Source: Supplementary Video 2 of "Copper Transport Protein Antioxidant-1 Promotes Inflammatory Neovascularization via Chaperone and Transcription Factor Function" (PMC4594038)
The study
The authors study the copper transport protein Atox1 in blood vessel growth and inflammation, using wild-type and Atox1 knockout mice and cultured endothelial cells.

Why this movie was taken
It is one of four intravital recordings, two mice per group (wild type and Atox1 knockout), of neutrophils in postcapillary venules of the cremaster muscle in living, anaesthetised mice. The file does not say which genotype this one is. TNFα was injected into the scrotum 3 h before the muscle was exposed. Grey is bright field; red is an infused Alexa Fluor 647-labelled anti-Gr-1 antibody, which marks neutrophils. Single panel, 60x objective, scale bar 10 µm. The printed clock runs from about 2:00 to 4:00 min over 240 frames, so about 0.5 s per frame; the supplement mentions a 10 s time lapse, which does not obviously match.

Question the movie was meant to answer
How do labelled neutrophils behave in the TNFα-treated venule over time, and does this depend on Atox1?

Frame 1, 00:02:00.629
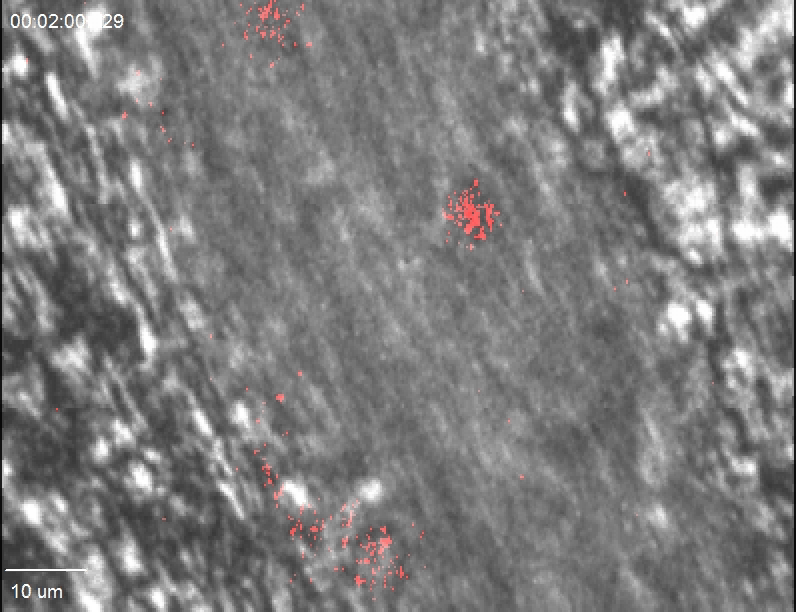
This is a postcapillary venule, the vessel segment where neutrophils normally leave the blood. From other work, TNFα makes its endothelium display E- and P-selectin, which catch passing neutrophils and let them roll, and ICAM-1 and VCAM-1. Chemokines then activate the neutrophils' β2 integrins, which grip ICAM-1 so that the cells stop, crawl and may cross the wall. Atox1 is a copper chaperone, also proposed to act in the nucleus. If it supports inflammatory gene expression in endothelium, its loss should leave fewer neutrophils captured or firmly held; the genotype here is not given.

Three hours or more after TNFα, the venule is still perfused, judging by the fine streaks along its roughly 50 µm lumen, probably blurred red cells. Few neutrophils occupy this stretch. Anti-Gr-1 marks one compact cell, about 7 µm across, over the mid-lumen, another at the upper edge of the field, and a looser group of probably two or three along the lower left wall. The cell over mid-lumen need not be free in the stream, because it could sit on the near or far wall. Its sharp outline suggests it is slow, since free-flowing cells should smear, but one frame cannot separate rolling from arrest.

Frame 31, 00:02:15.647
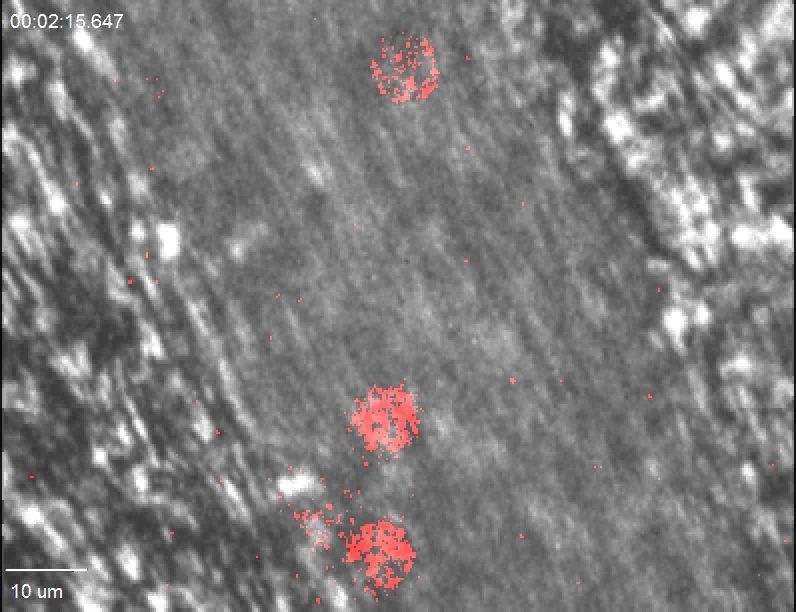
Neutrophils on this endothelium are in different stages of capture. The mid-lumen cell is rolling, so it must sit on the near or far wall: it travels about 20 µm along the streak axis, toward the top of the field, and slows from roughly 2.4 to 0.6 µm/s. That is much too slow for free flow, and mostly too fast for crawling, so selectin bonds are probably forming ahead and breaking behind as shear pushes it. In other TNFα-treated venules, E-selectin and partly activated β2 integrins produce such slow rolling; the braking here may mean integrins are engaging, but it has not stopped.

The neutrophil by the lower left wall holds its place within about 1 µm throughout, which fits integrin-mediated arrest. A newcomer passes it, covering about 17 µm in the last 2.5 s (near 7 µm/s), as expected with fewer or shorter-lived bonds. The upper-edge cell drifts slowly out in the same direction. No neutrophil visibly crosses the wall.

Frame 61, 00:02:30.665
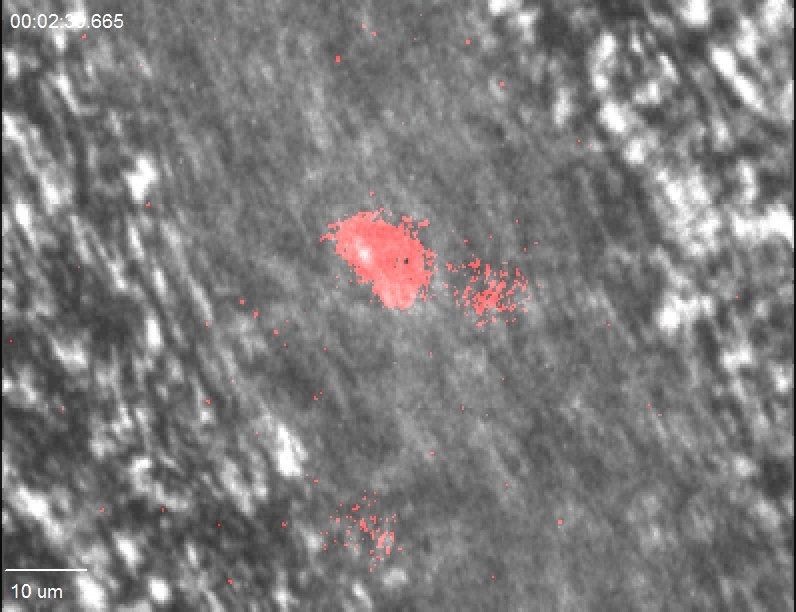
The endothelium is holding some neutrophils while letting others pass, so how long the bonds last seems to differ from cell to cell. The newcomer that passed the lower-left neutrophil speeds up from about 4 to 8 µm/s and is then lost from view near the left wall; its selectin bonds probably failed before integrins could stop it. The earlier roller brakes further, from about 1.6 to under 0.5 µm/s near the downstream edge, close to arrest. The lower-left neutrophil stays put, apart from shifts no larger than the tissue's own motion.

More neutrophils arrive from upstream. A faint signal rolls at roughly 3 to 7 µm/s and by 2:29 resolves into two rounded bodies, so it is probably two neutrophils. A brighter one creeps in at about 2 to 3 µm/s until 2:29, then apparently skips past them, covering about 39 µm in 1.5 s (18 to 34 µm/s), as if its tethers broke before new ones formed. Its length along the flow may be smear, shear stretching or two touching cells.

The roller's brief disappearance is not evidence of release, because the held lower cell dims too, probably from a focus shift. No transmigration is visible.

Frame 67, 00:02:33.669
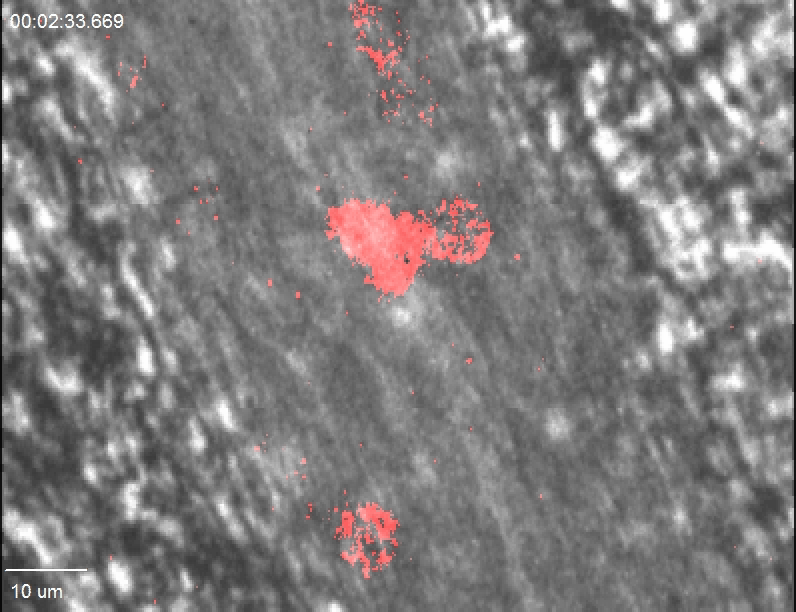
The endothelium has caught the bright neutrophil (or touching pair) that was overtaking the faint ones. After some 39 µm in 1.5 s, it now shifts only about 2 µm in 3 s, slowly downstream. Such a sudden stop, unlike the first roller's gradual braking, would fit chemokine-triggered integrin activation, which in other work takes under a second. Dense selectin bonds could also do it, and with slow creep continuing, 3 s is too short to call firm adhesion.

A fainter neutrophil keeps rolling at about 2 to 3 µm/s and draws alongside. Neutrophils can tether to each other through L-selectin and PSGL-1, but overlap in projection does not show contact. Another faint cell, probably the second of the two faint arrivals, appears just downstream of it and moves at roughly 3 to 6 µm/s as it nears the upper neutrophil.

That upper neutrophil, probably the first roller, is visible again and barely moves, supporting the focus-shift explanation. The lower-left cell also holds. None visibly crosses the wall.

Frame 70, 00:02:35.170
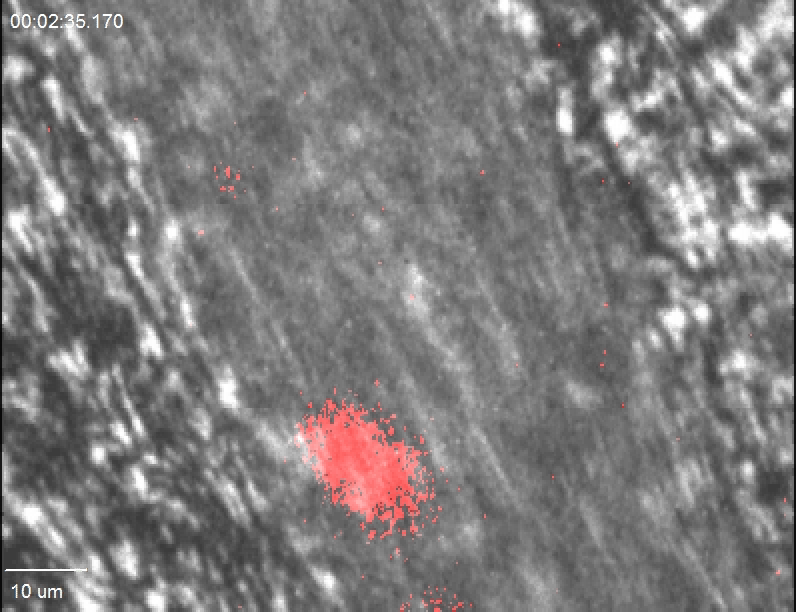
For the first second the endothelium keeps its grip: the bright neutrophil or pair, the upper neutrophil and the lower-left one each shift by about 1 µm or less, and the faint roller beside the pair slows to about 1 to 2 µm/s. More or longer-lived bonds, perhaps with integrins joining the selectins, are probably opposing shear there.

In the next half second, the upper neutrophil, the pair and its neighbour all disappear, and a large Gr-1-bright body, about 17 µm long, appears close to the lower-left cell, which can no longer be told apart. Shear could have freed the pair, but three cells letting go together is less likely than a jump in focus. The new body is probably one or more neutrophils newly arrived from upstream, or cells on the opposite wall coming into view. If it were the pair itself, it would have gone some 27 µm upstream while the venule walls barely moved, which would require brief flow reversal. So neither release nor a new capture is established.

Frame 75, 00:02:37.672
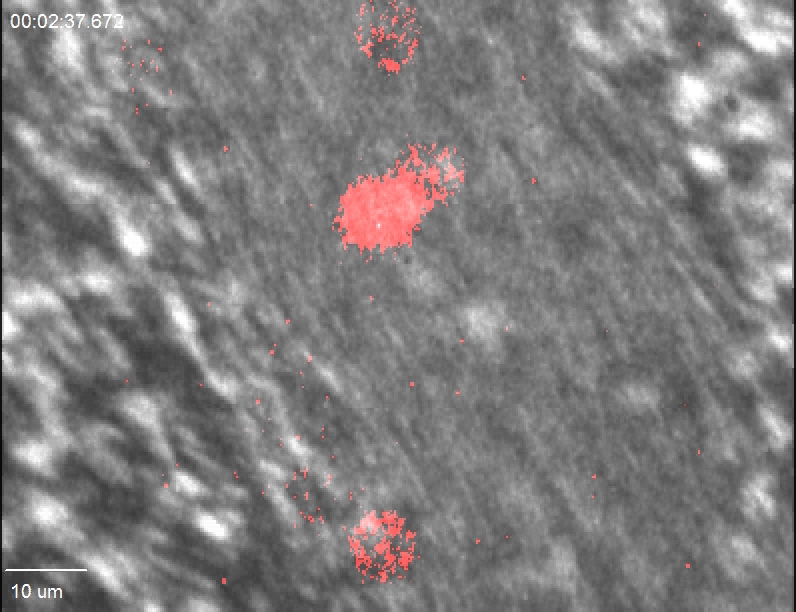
The endothelium has not released the bright neutrophil, but it has not held it still either. The cell reappears at 2:36.7 about 3 µm downstream of where it was last seen 2 s earlier, with a rounder outline, and then moves well under 1 µm in the next second. That is roughly 1 µm/s, so bonds were probably still breaking and re-forming under shear, as in slow rolling, before the grip tightened. β2 integrins binding ICAM-1 could be engaging now, but one second of stillness does not separate this from dense selectin bonds. The lower-left neutrophil is also still bound, within about 2 µm, and an upper neutrophil is visible again.

Beside the bright cell, the faint neutrophil creeps roughly 3 µm downstream in that second, so its bonds are probably still turning over while its neighbour's hold.

The large Gr-1-bright body alternates with these cells and returns near the same place by the left wall. It is therefore probably one or more slow or held neutrophils at another depth, which makes the previous note's flow reversal or new arrival unlikely. The tissue's focus also changes repeatedly, so sudden appearances here cannot be counted as capture or release. No neutrophil visibly crosses the wall.

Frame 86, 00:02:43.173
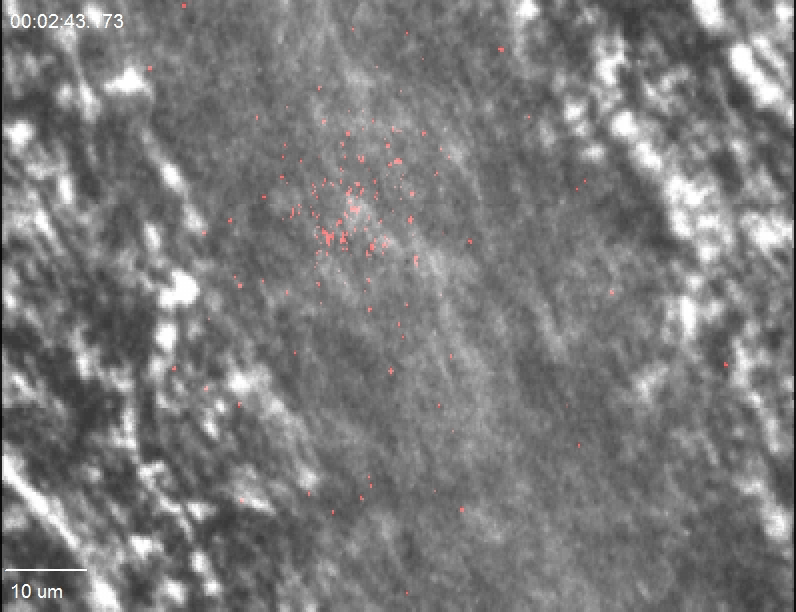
The endothelium tightens its grip on the bright neutrophil while the cell beside it rolls away. The bright one makes a last shift of about 2 µm downstream until about 2:39 and then stops travelling with the flow, having slid some 7 µm since its abrupt halt at 2:31. It then edges about 2 to 3 µm across the flow. About 4 s without downstream motion fits β2-integrin arrest, though firm adhesion is often defined as about 30 s without moving. As its neighbour leaves, it looks round and about 10 µm across, so what I called a pair was probably one neutrophil.

The faint neutrophil separates downstream, covering about 11 to 12 µm at roughly 2 to 4 µm/s. Its selectin bonds probably still turn over without integrins locking, and any contact between the two was not strong enough to hold it.

The lower-left neutrophil holds as it dims. The upper one fades at the field edge, so its fate is unclear. In the last second, tissue detail changes and the bright cell leaves only faint signal at the same spot, indicating a focus change rather than release or transmigration.

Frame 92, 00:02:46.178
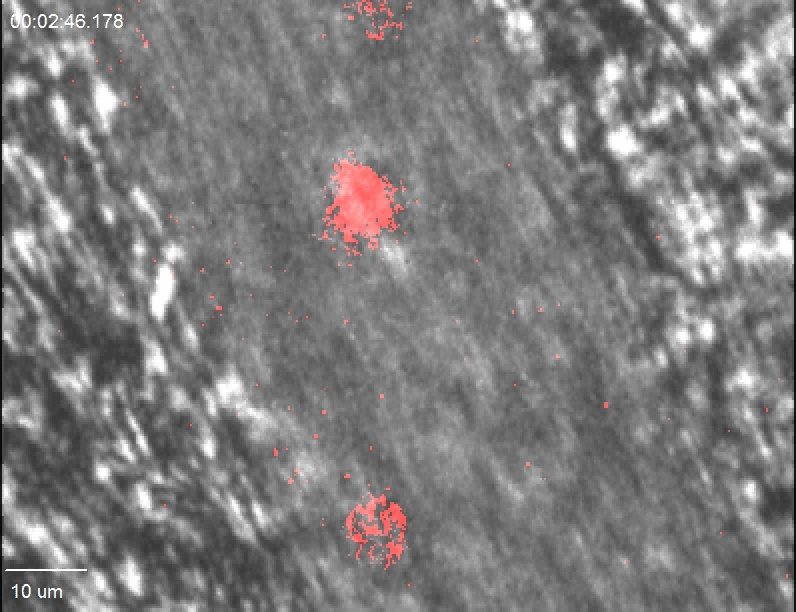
The endothelium is holding neutrophils around its circumference while blood keeps flowing, as the streaks show. The bright neutrophil stays within about 1 µm, so it has now gone about 8 s without moving downstream, further favouring β2-integrin arrest, though not proving it. It fades for about a second as the side wall and streaks sharpen, then returns to the same spot. So it probably sits on the near or far wall, out of the mid-vessel plane.

In that plane, Gr-1 marks a neutrophil on the luminal edge of the left wall, with fainter signal upstream, near where the large body was seen. The upper of these shifts only 1 to 2 µm in 1.5 s, so it is probably adherent, not newly captured. The lower neutrophil also holds; its rim-like signal suits a surface antigen.

Near the downstream edge, a neutrophil, perhaps the departing roller, creeps about 3 to 4 µm, too slowly for weakly tethered rolling. None visibly crosses the wall.

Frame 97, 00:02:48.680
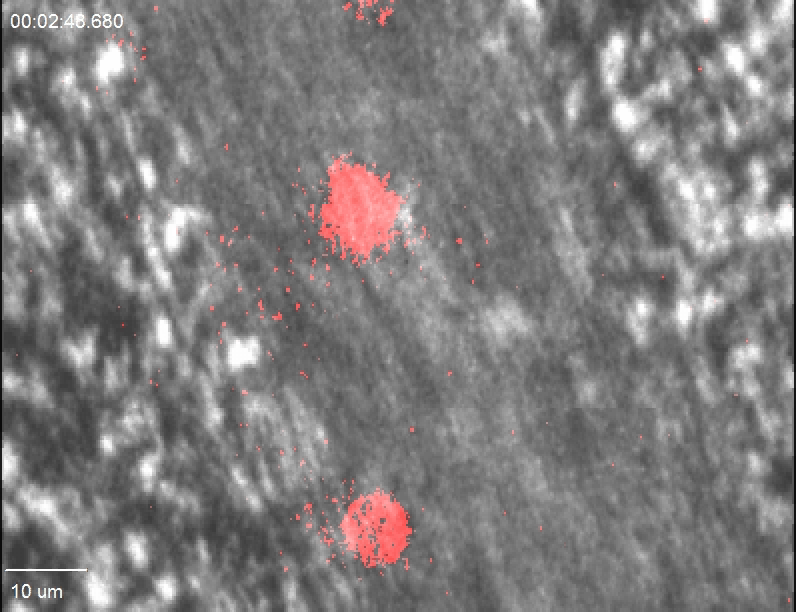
The endothelium keeps holding the neutrophils in view, and no new one is clearly captured, released or crossing the wall. The bright neutrophil wavers by only 1 to 2 µm without net downstream travel, although blood still streaks past, so its hold since it stopped sliding reaches about 10 s. That makes a β2-integrin grip on ICAM-1 more likely than selectin bonds alone, but is still short of the usual 30 s criterion. Its outline broadens briefly and then becomes compact again, which may be focus rather than spreading.

The lower neutrophil stays within about 1 µm, as expected for arrest. It and the neutrophil at the downstream edge fade together for about a second and return to nearly the same places, while the bright cell stays strong. The two therefore probably sit at a similar depth, different from the bright cell's, and their changing Gr-1 signal does not report detachment. The downstream one no longer clearly creeps, although the field edge cuts it off. Sparse signal also returns near the left wall, consistent with the neutrophil seen there earlier.

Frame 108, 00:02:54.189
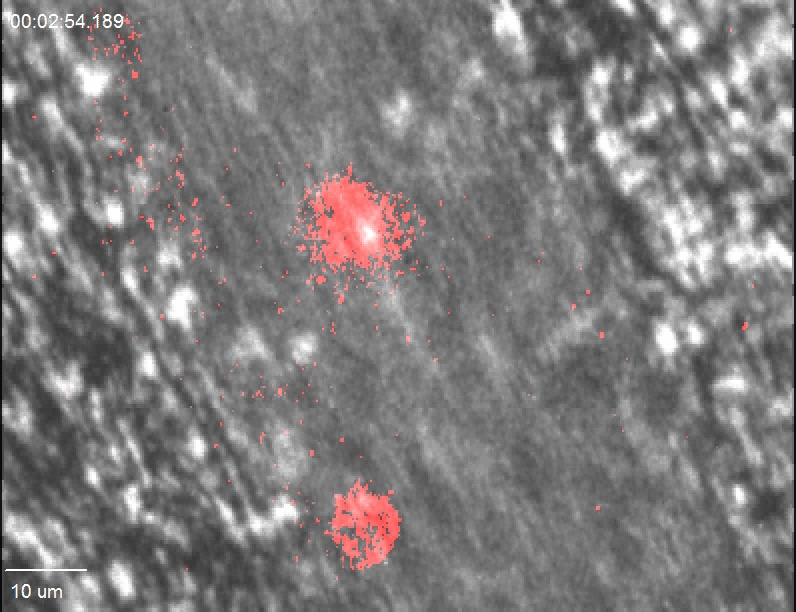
The bright neutrophil stays bound and is starting to spread and shift against the flow. Its centre moves about 2 µm upstream in 5.5 s, some 16 s after it stopped sliding, and shear cannot push a cell that way. From 2:51 to 2:53 it widens from about 10 to 15 µm across the flow: the edge facing the left wall advances about 2 µm while the opposite edge stays. It could be flattening on ICAM-1 before crawling, with β2 integrins holding it. Defocus adds to the broadening, because its edge then breaks up for about a second, and an overlapping cell is not excluded.

In the last frame the tissue beside both walls lurches some 2 to 3 µm upstream. Similar brief lurches recur every few seconds, probably with breathing, and the neutrophils' recorded positions do not follow them, so this one is not evidence that the cells slip.

The lower neutrophil also stays bound, within about 1 to 2 µm, and fades and returns in place. The downstream-edge one does not return with it, so it probably moved out of view. No neutrophil visibly crosses the wall.

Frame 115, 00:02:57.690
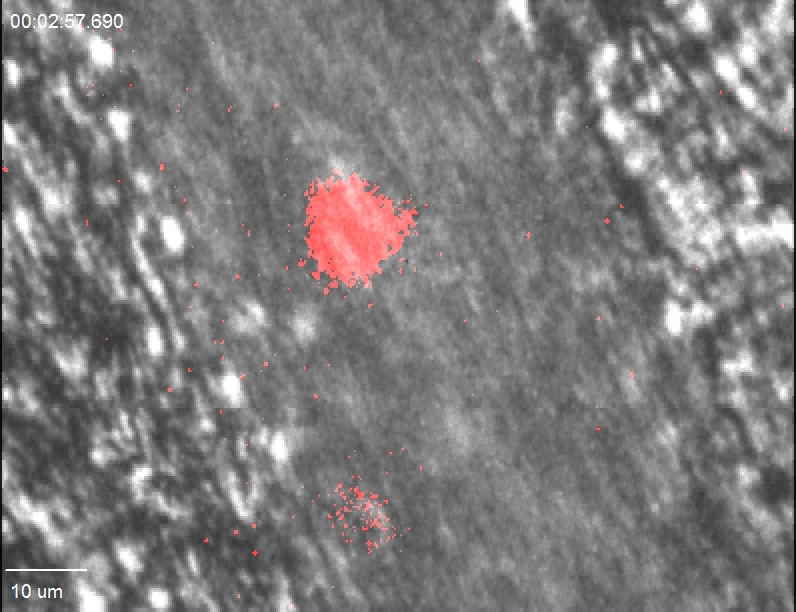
The endothelium still grips the bright neutrophil, which moves under about 1 µm while blood streaks past, about 19 s after it stopped sliding. Its edge sharpens again, yet the cell stays some 13 to 14 µm across, so defocus alone explains the widening less well. It is probably flattened on ICAM-1. A blunt bulge persists for about 2.5 s on the side away from the left wall. The cell has been shifting upstream and slightly toward that wall, so the bulge is more likely a trailing part that has not yet let go than a leading lamellipod, although an overlapping neutrophil remains possible.

The tissue beside the right wall returns about 2 to 3 µm downstream after its lurch without carrying this cell along.

The lower neutrophil also stays within about 1 µm. Its Gr-1 signal concentrates toward the downstream end for about 2 s, then nearly fades. That could hint at polarization, but left-wall signal fades at the same time, favouring focus over release. No neutrophil visibly crosses the wall.

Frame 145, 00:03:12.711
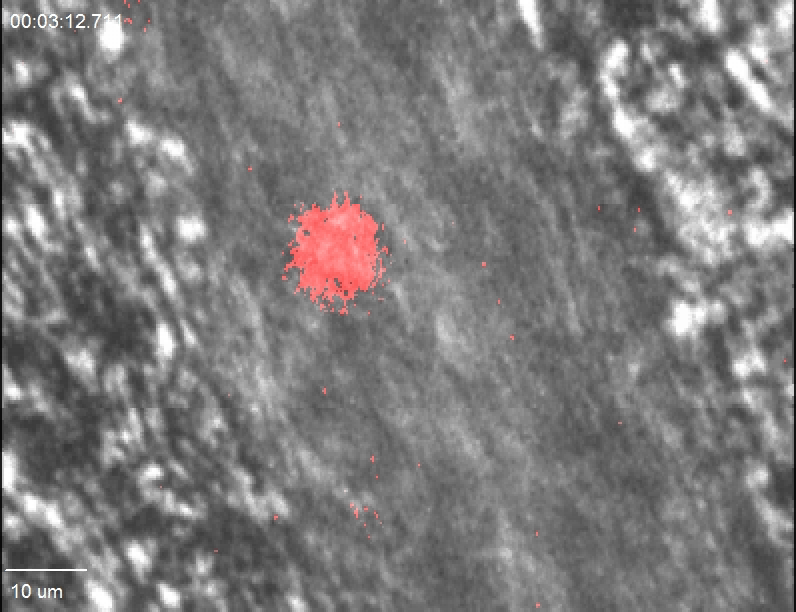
The bright neutrophil is firmly arrested and is now probably crawling. About 34 s have passed since it stopped sliding with the flow, beyond the usual 30 s criterion. Over 15 s it moves about 3 to 4 µm, mainly toward the left wall and partly upstream, while the tissue on both sides and the lower neutrophil show net shifts of no more than about 1 to 2 µm. That is roughly 0.2 µm/s, close to the 10 µm per minute measured for crawling neutrophils in other cremaster venules (PMC4007766), and shear cannot push a cell upstream. In other work such crawling depends on the β2 integrin Mac-1 binding ICAM-1 (PMC3603207).

Its bulge is drawn in by 3:05 and pointed away from this movement. With the front advancing first and the rear following, this fits a retracting tail, though an overlapping cell is not excluded.

Gr-1 also marks a body along the upper left wall, but its signal rises and fades with the stationary lower neutrophil's, suggesting focus rather than arrival. No neutrophil visibly crosses the wall.

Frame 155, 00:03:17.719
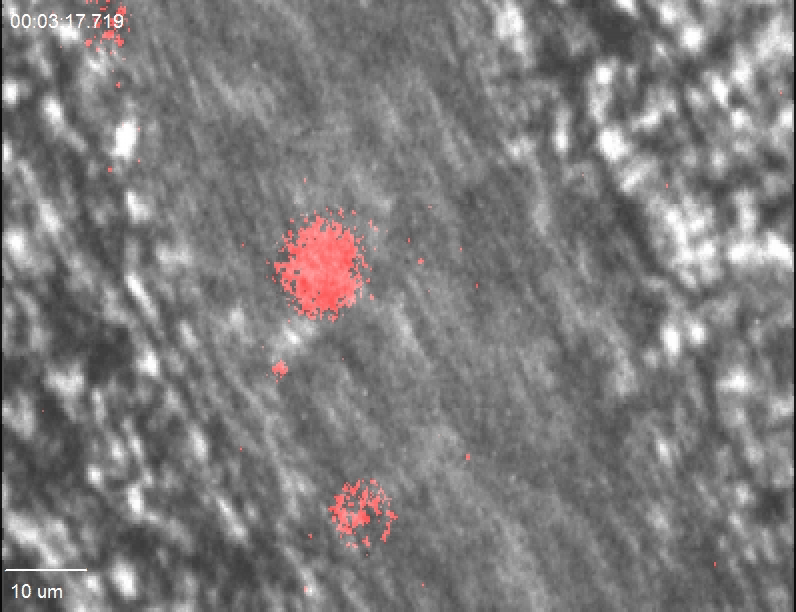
The bright neutrophil, about 39 s after it stopped sliding, takes another step: it moves almost 3 µm, toward the left wall and partly upstream. Most of this comes between 3:15.5 and 3:17.2, when the tissue beside both walls is steady. The wall tissue lurches 2 to 3 µm upstream only in the final half second, and this cell does not share such lurches. The step therefore supports crawling on β2 integrins, with the cell alternately waiting and moving, rather than carriage by the wall.

The lower neutrophil also stays bound, reappearing as a ring within about 2 µm of its old place. The upper-left body brightens with it, again suggesting focus rather than arrival.

Between the bright and lower neutrophils, a speck of Gr-1 signal about 2 µm wide appears and travels about 4 to 5 µm downstream in the last second, against the tissue shift. It may be the in-focus part of a rolling neutrophil, a weakly labelled leukocyte or a cell fragment. No neutrophil visibly crosses the wall.

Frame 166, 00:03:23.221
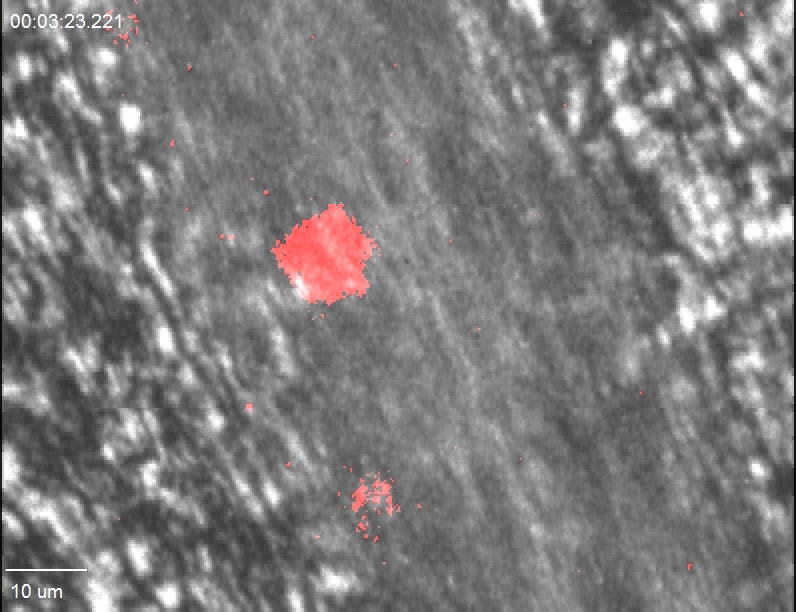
The bright neutrophil pauses, still arrested about 45 s after it stopped sliding. In the first half second the tissue beside the walls springs back 2 to 3 µm downstream, yet the neutrophil moves under 0.5 µm, so this tissue motion is not carrying it. It then wavers by 1 to 2 µm, ending slightly downstream, without further net travel toward the left wall. β2 integrins probably still hold it between steps. Its edge becomes sharper and more angular, with small corners that shift from second to second. Short actin-driven protrusions could do this, although better focus contributes, and no persistent front forms.

The small Gr-1 speck keeps going downstream past the left side of this neutrophil, covering about 4 to 5 µm in 2 s and perhaps another 5 µm before it is lost. That is not tissue recoil, and roughly 2 to 5 µm/s fits a rolling leukocyte partly in focus or a tethered fragment.

The lower neutrophil shifts about 2 µm and stays bound, its Gr-1 signal faint and patchy. No neutrophil visibly crosses the wall.

